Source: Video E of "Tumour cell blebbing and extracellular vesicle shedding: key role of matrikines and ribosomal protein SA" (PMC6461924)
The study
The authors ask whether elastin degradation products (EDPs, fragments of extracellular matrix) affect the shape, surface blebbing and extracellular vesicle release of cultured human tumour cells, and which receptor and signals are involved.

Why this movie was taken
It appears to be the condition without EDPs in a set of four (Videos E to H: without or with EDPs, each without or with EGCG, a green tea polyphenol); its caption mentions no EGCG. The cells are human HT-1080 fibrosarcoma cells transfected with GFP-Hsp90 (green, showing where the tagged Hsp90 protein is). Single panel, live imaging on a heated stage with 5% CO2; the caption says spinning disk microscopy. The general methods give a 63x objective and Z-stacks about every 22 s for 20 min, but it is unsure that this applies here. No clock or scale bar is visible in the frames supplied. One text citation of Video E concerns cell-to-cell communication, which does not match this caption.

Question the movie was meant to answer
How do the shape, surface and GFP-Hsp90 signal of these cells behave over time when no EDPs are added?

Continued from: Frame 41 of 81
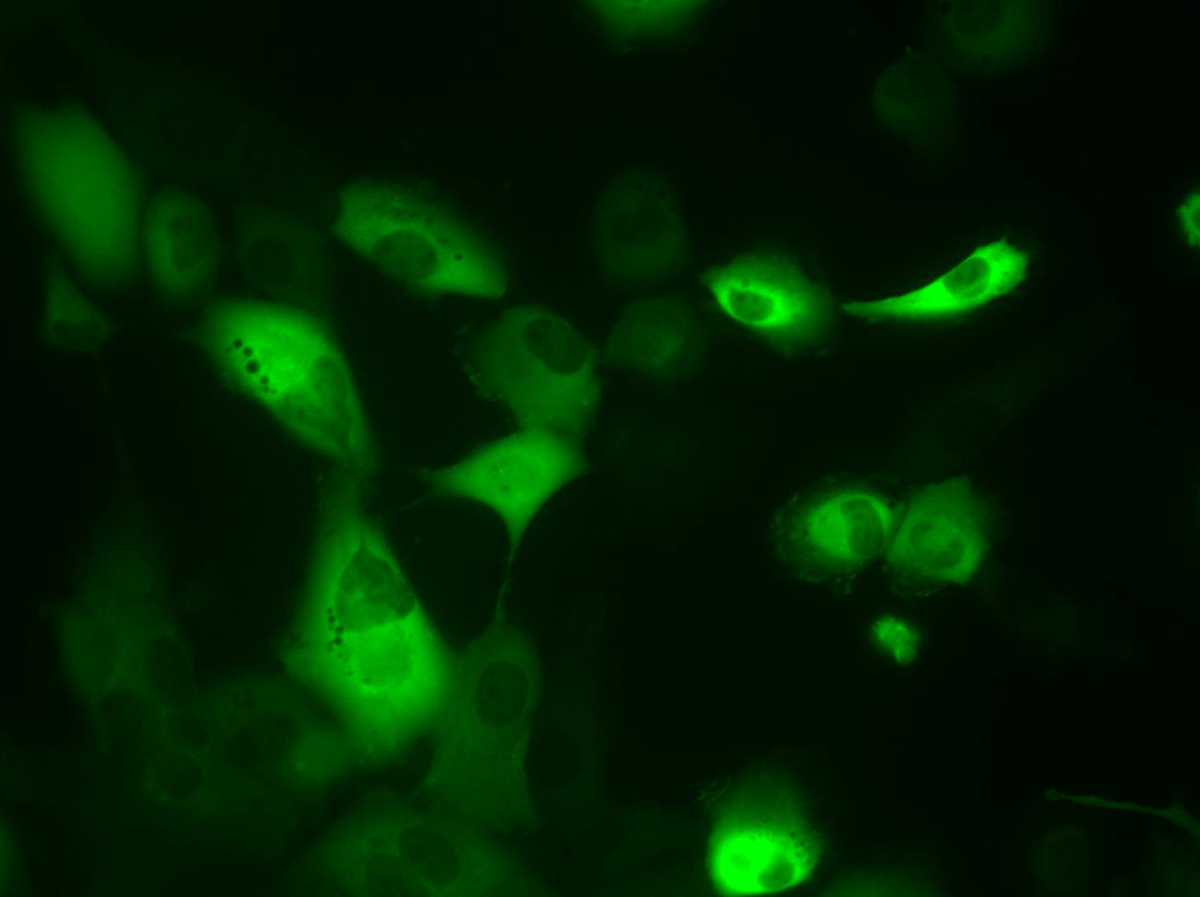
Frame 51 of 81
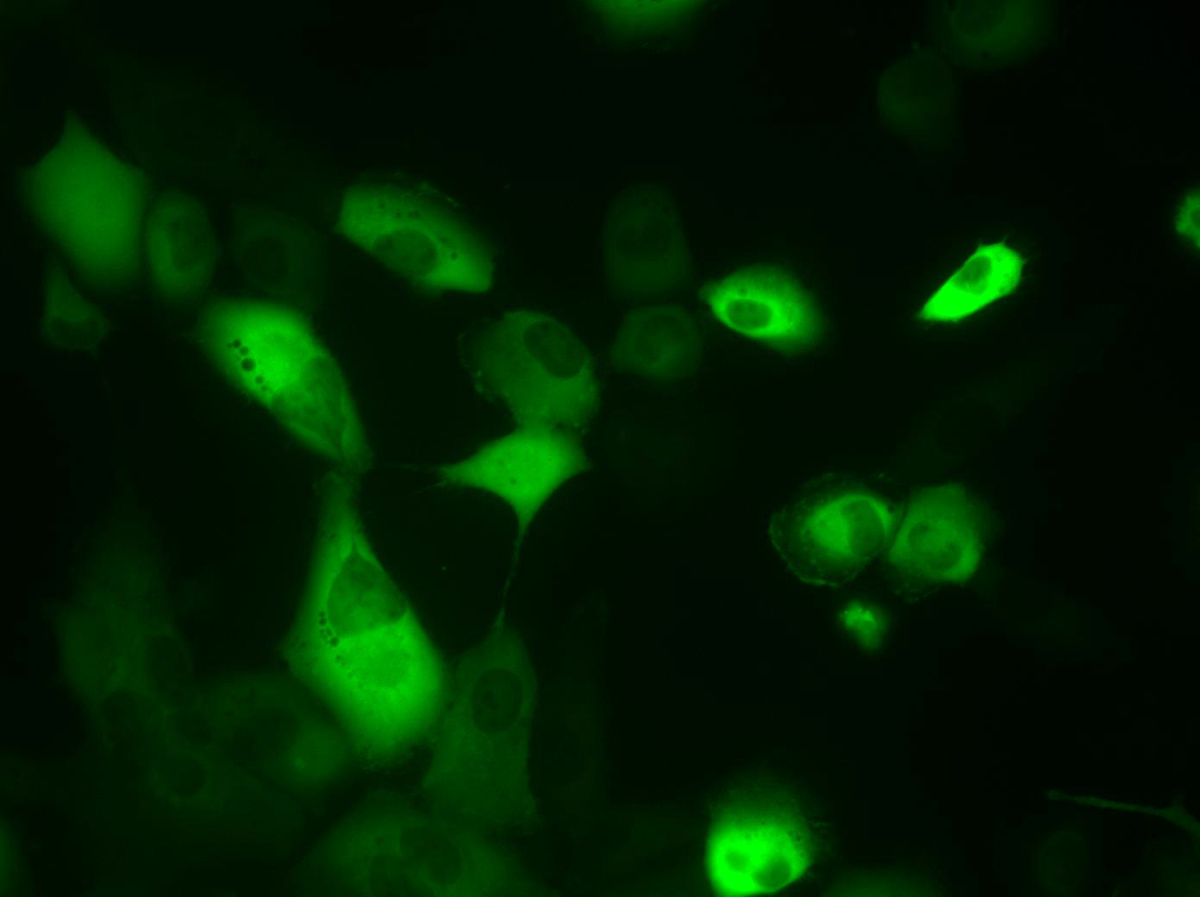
The long spindle cell has now released its other end. Its tail toward the neighbour thinned and shortened a little at first, then recoiled by about frame 46 into a short point, most of it over two frames, and stayed there. The end that recoiled earlier kept its newly regained corners and spikes, so the balance of adhesion has switched: the tail I judged the stronger anchor at frame 31 has failed. This resembles rear release in a migrating cell, though net travel is not established. GFP-Hsp90 brightens as the body compacts, probably by thickening rather than new synthesis.

The left cell of the touching pair gradually joined its scattered marginal spots into a thin, curved rim, probably an actin-rich ruffle reforming. The lower large cell narrowed its neck beside the linked cell without visibly separating, and the far-left cell drew its broad top into a point, as expected of contraction around an anchored tip.

The lumpy body shifted in small steps along the underside of the pair, toward the left cell's lower margin, while its lower lobe blurred. It is therefore not firmly attached to the dish, but a shift this consistent in direction could be a drift or a pull. The cell at the field edge still blebs, without visible shedding.

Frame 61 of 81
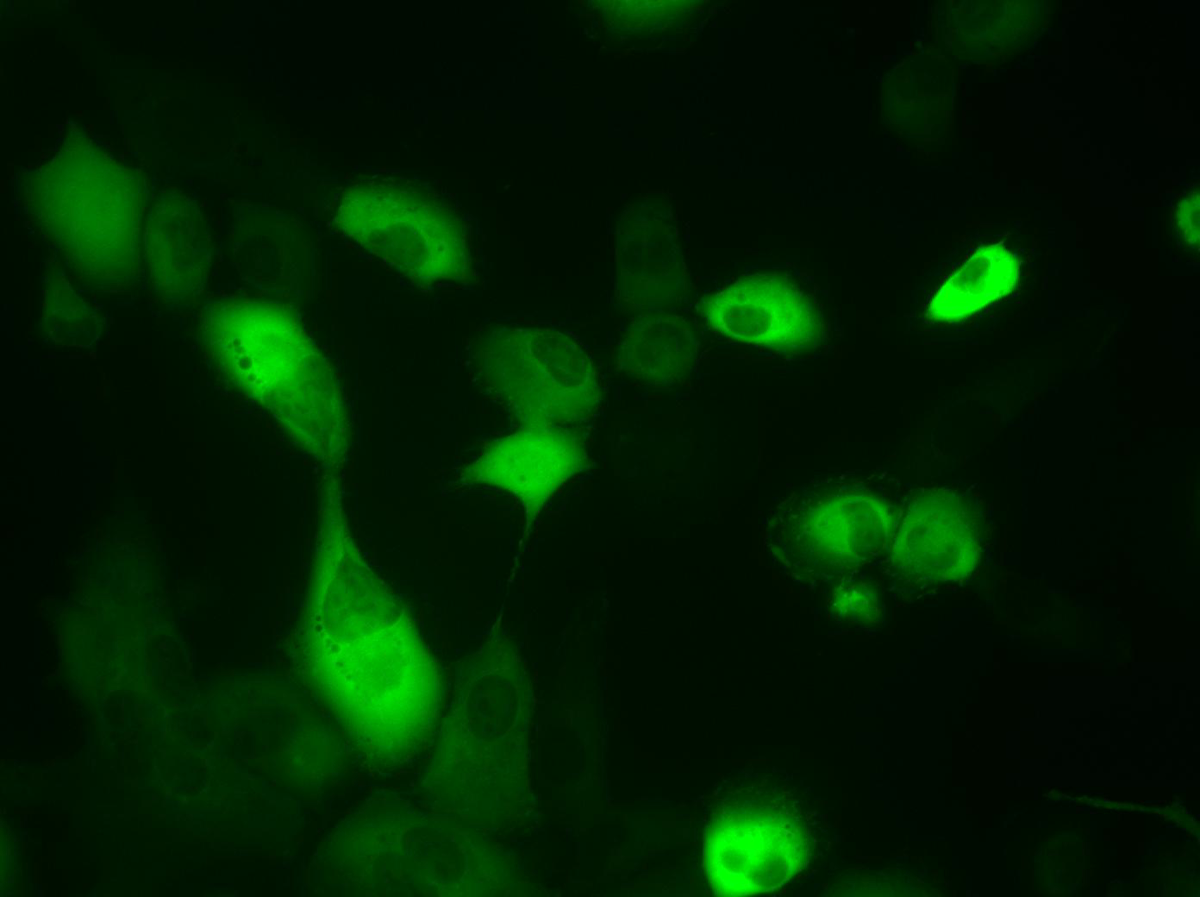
Neighbouring cells pull apart in pairs, which fits links failing under tension. At frame 54 the thin strands from the bright central cell's left corner to the neck between the two large cells were gone; that corner shortened, and the neck edge bowed the opposite way in the same step. One step later the upper central cell pulled in the blunt end facing the dim cell, leaving a hooked point beside a concave edge, and the dim cell's facing top flattened. Both members recoiling at once is what a broken tether would give, although no strand is seen between the second pair. Unconnected cells, such as the long spindle cell, did not jump, so this is neither a recording gap nor a disturbance of the whole field. The first release may have shifted load to the second.

The two large cells went on narrowing around their neck without visibly separating. The strand below the bright cell thinned but still reaches its neighbour.

In the touching pair, the left cell's rim broke up again, consistent with cycling edge actin. The lumpy body kept approaching its lower margin, where fine projections now reach toward it. They could be drawing it in, though this is a guess. The cell at the field edge still blebs; no bleb visibly detaches.

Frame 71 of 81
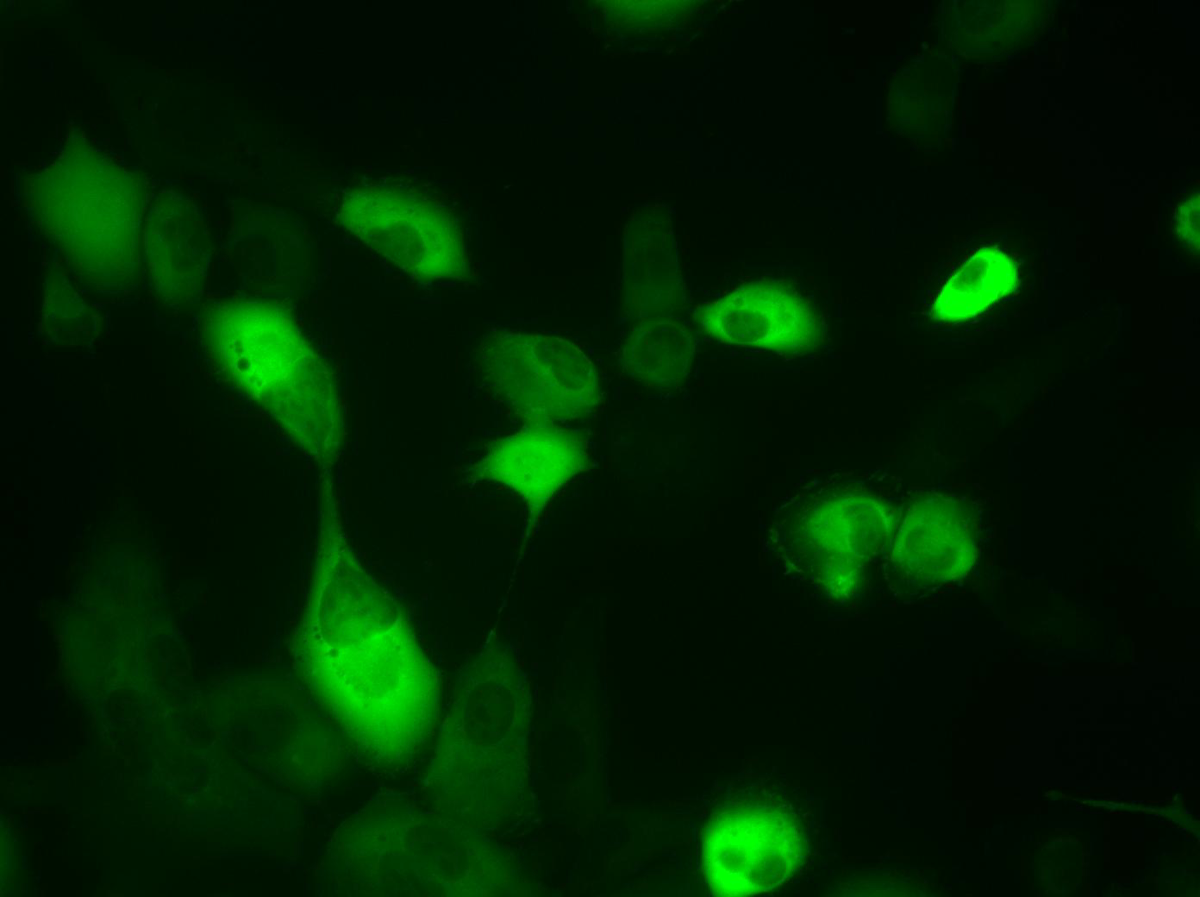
The lumpy body has docked on the left cell of the touching pair. It closed the gap in small, similar steps, reached the cell's lower margin by about frame 65, and then stayed. So steady a path into one margin, after fine projections had reached toward it, suggests that the cell's edge held it and edge actin drew it in; flow is still possible. Once it docked, GFP-Hsp90 rose between the body and the cell's thick centre, as if cytoplasm were massing there or the body were moving over the cell. Overlap could look similar, and no engulfment is visible. Because the body arrived from outside, it is not evidence of shedding by this cell.

That cell's rim joined into a thin, nearly continuous line over several frames, then partly broke into spots, fitting the ruffle cycling seen before. The dim cell above the bright central cell narrowed and the neck between the linked large cells thinned, both gradually, which suggests continued slow contraction rather than sudden release. The strand below the bright cell is fainter but still traceable, as if stretched thin. The lower large cell shows fainter, less distinct Hsp90-excluding compartments, so some are probably lost or out of focus. The cell at the field edge continues to bleb.

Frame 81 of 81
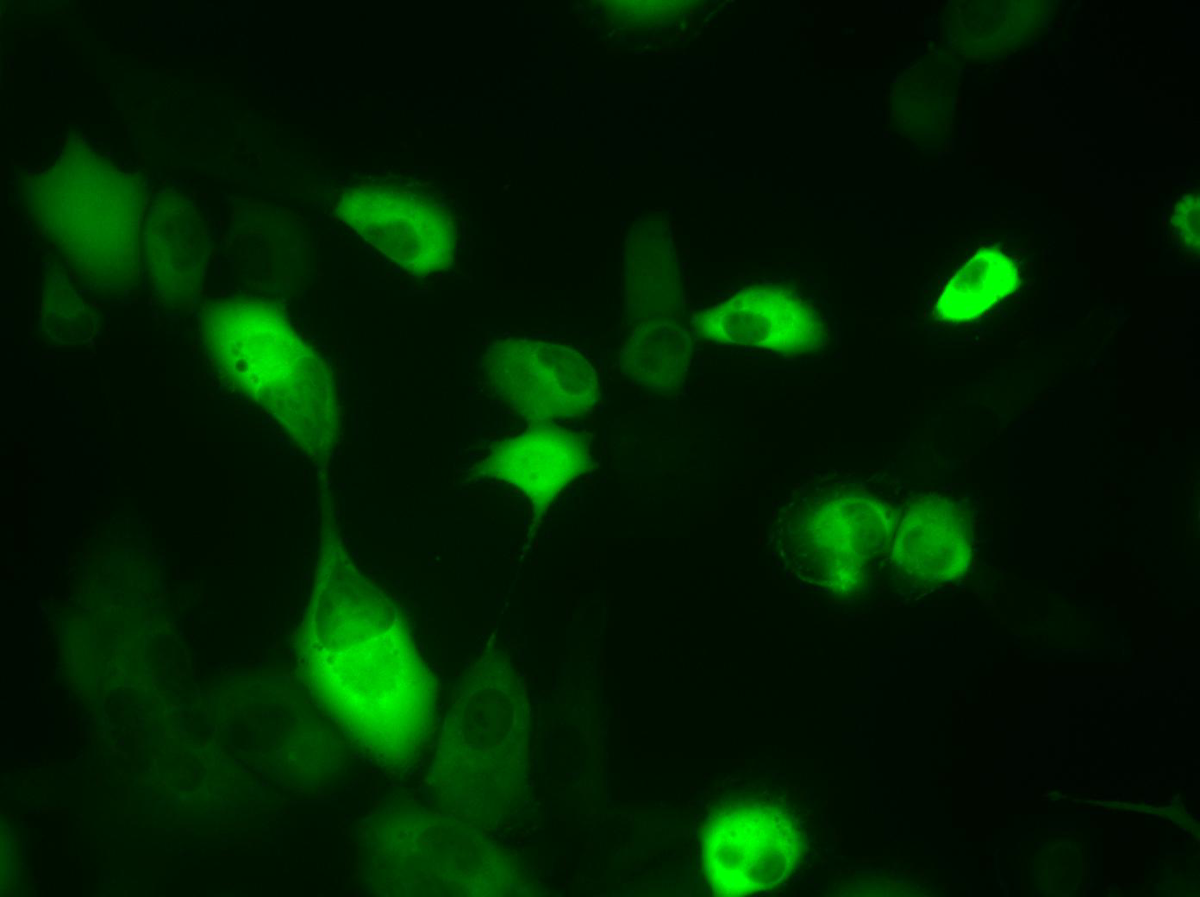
The bright central cell and the blunted cell below it stay linked, but their strand is thinning into beads. Its upper part narrows progressively and breaks into small GFP-Hsp90-containing swellings, while its middle becomes almost too faint to follow. Membrane tubes under tension often bead this way as cytoplasm drains or pools, so this is probably a retraction fibre or thin bridge near failure. Neither rupture nor transfer between the cells is visible.

The dim cell above lost its ragged side and became smoother, the upper central cell drew in its pointed corner, and the neck between the linked large cells thinned further, all consistent with continued contraction. The lumpy body stays at the margin of the paired cell, whose rim has rejoined, and a thick band of GFP-Hsp90 still connects it to the cell's centre. Adhesion therefore looks likelier than chance overlap, without showing uptake.

The tiny speck in the open space beside the strand, which has come and gone since about frame 43, is visible again; it is probably a particle drifting through focus, and its origin is unseen. Without added EDPs, most of these cells ruffle and retract, and the one at the field edge blebs continuously: its lobes change at almost every frame, yet none is seen to detach.

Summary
HT-1080 cells keep their shape by balancing protrusion and adhesion against actomyosin contraction, and here the balance shifts toward retraction. Frame 1 matches frame 81 as closely as consecutive frames match each other, so it is an end image placed first, and the sequence really starts at frame 2.

From frame 2 to about frame 13 the cells are broad, with ruffled margins and Hsp90-excluding compartments. The cell below the bright central cell recoils at frames 9 to 11, a dim upper cell fastest around frame 16, and the long spindle cell at one end by frame 31 and the other by frame 46. At frames 53 to 56 two pairs of neighbours recoil from each other one step apart, the first as the thin strands between them vanish. By frame 81 the strand is beaded and the large cells' neck is thin. The cell at the field edge starts to bleb by about frame 5 and does not stop. A lumpy body sinks into focus by frame 39, moves steadily to the paired cell and docks by about frame 65. Real times are unknown, since 81 frames do not fit 22 s over 20 min.

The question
The movie answers this partly. Without EDPs, the cells are not static: many retract from broad to compact or spindle shapes. Most surfaces show ruffles and folds that fade or re-form, but one cell blebs vigorously, its outline shifting several times more per frame than that of its neighbours. Blebbing is therefore rare here, not absent. No vesicle is seen detaching, although vesicles too small to resolve would be missed.

GFP-Hsp90 stays mainly cytosolic and weaker in most nuclei. It enters the blebs and brightens in compacting bodies, probably through thickness, with no clear relocalisation. The even background rise at frames 13 to 20 and small focus changes are not biology.

Retraction alone cannot be an EDP effect. The area above a fixed brightness falls by about 30% here, and also in the matched movies: about 58% with EDPs, 40% with EGCG alone and 25% with both. The EDP field retracts most, but these are single fields and the measure depends on expression and focus.

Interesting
First, cells retract in all four conditions. This could reflect phototoxicity, cooling or a medium change, with EDPs perhaps adding to it. I am confident of the retraction, not its cause. Dimmer illumination, unilluminated control fields and ROCK or myosin II inhibition would help separate these.

Second, contraction seems to pass between cells through thin links. The bright cell and the large cells' neck recoil in opposite directions as their strands disappear (frames 53 to 54), and the upper central and dim cells follow one step later. I am fairly confident of the first tether and unsure of the second. Cutting one strand with a laser would test whether a neighbour then lets go. The remaining strand to the blunted cell beads by frame 81; photoactivating a cytosolic protein in one cell would show whether it is open.

Third, the lumpy body is probably captured rather than shed. It approaches in small steps, fine projections reach toward it, and GFP-Hsp90 builds up where it docks. Capture by edge actin is a guess, with flow the main alternative. Membrane and actin labels with complete Z-stacks would show whether it is only held or taken up.

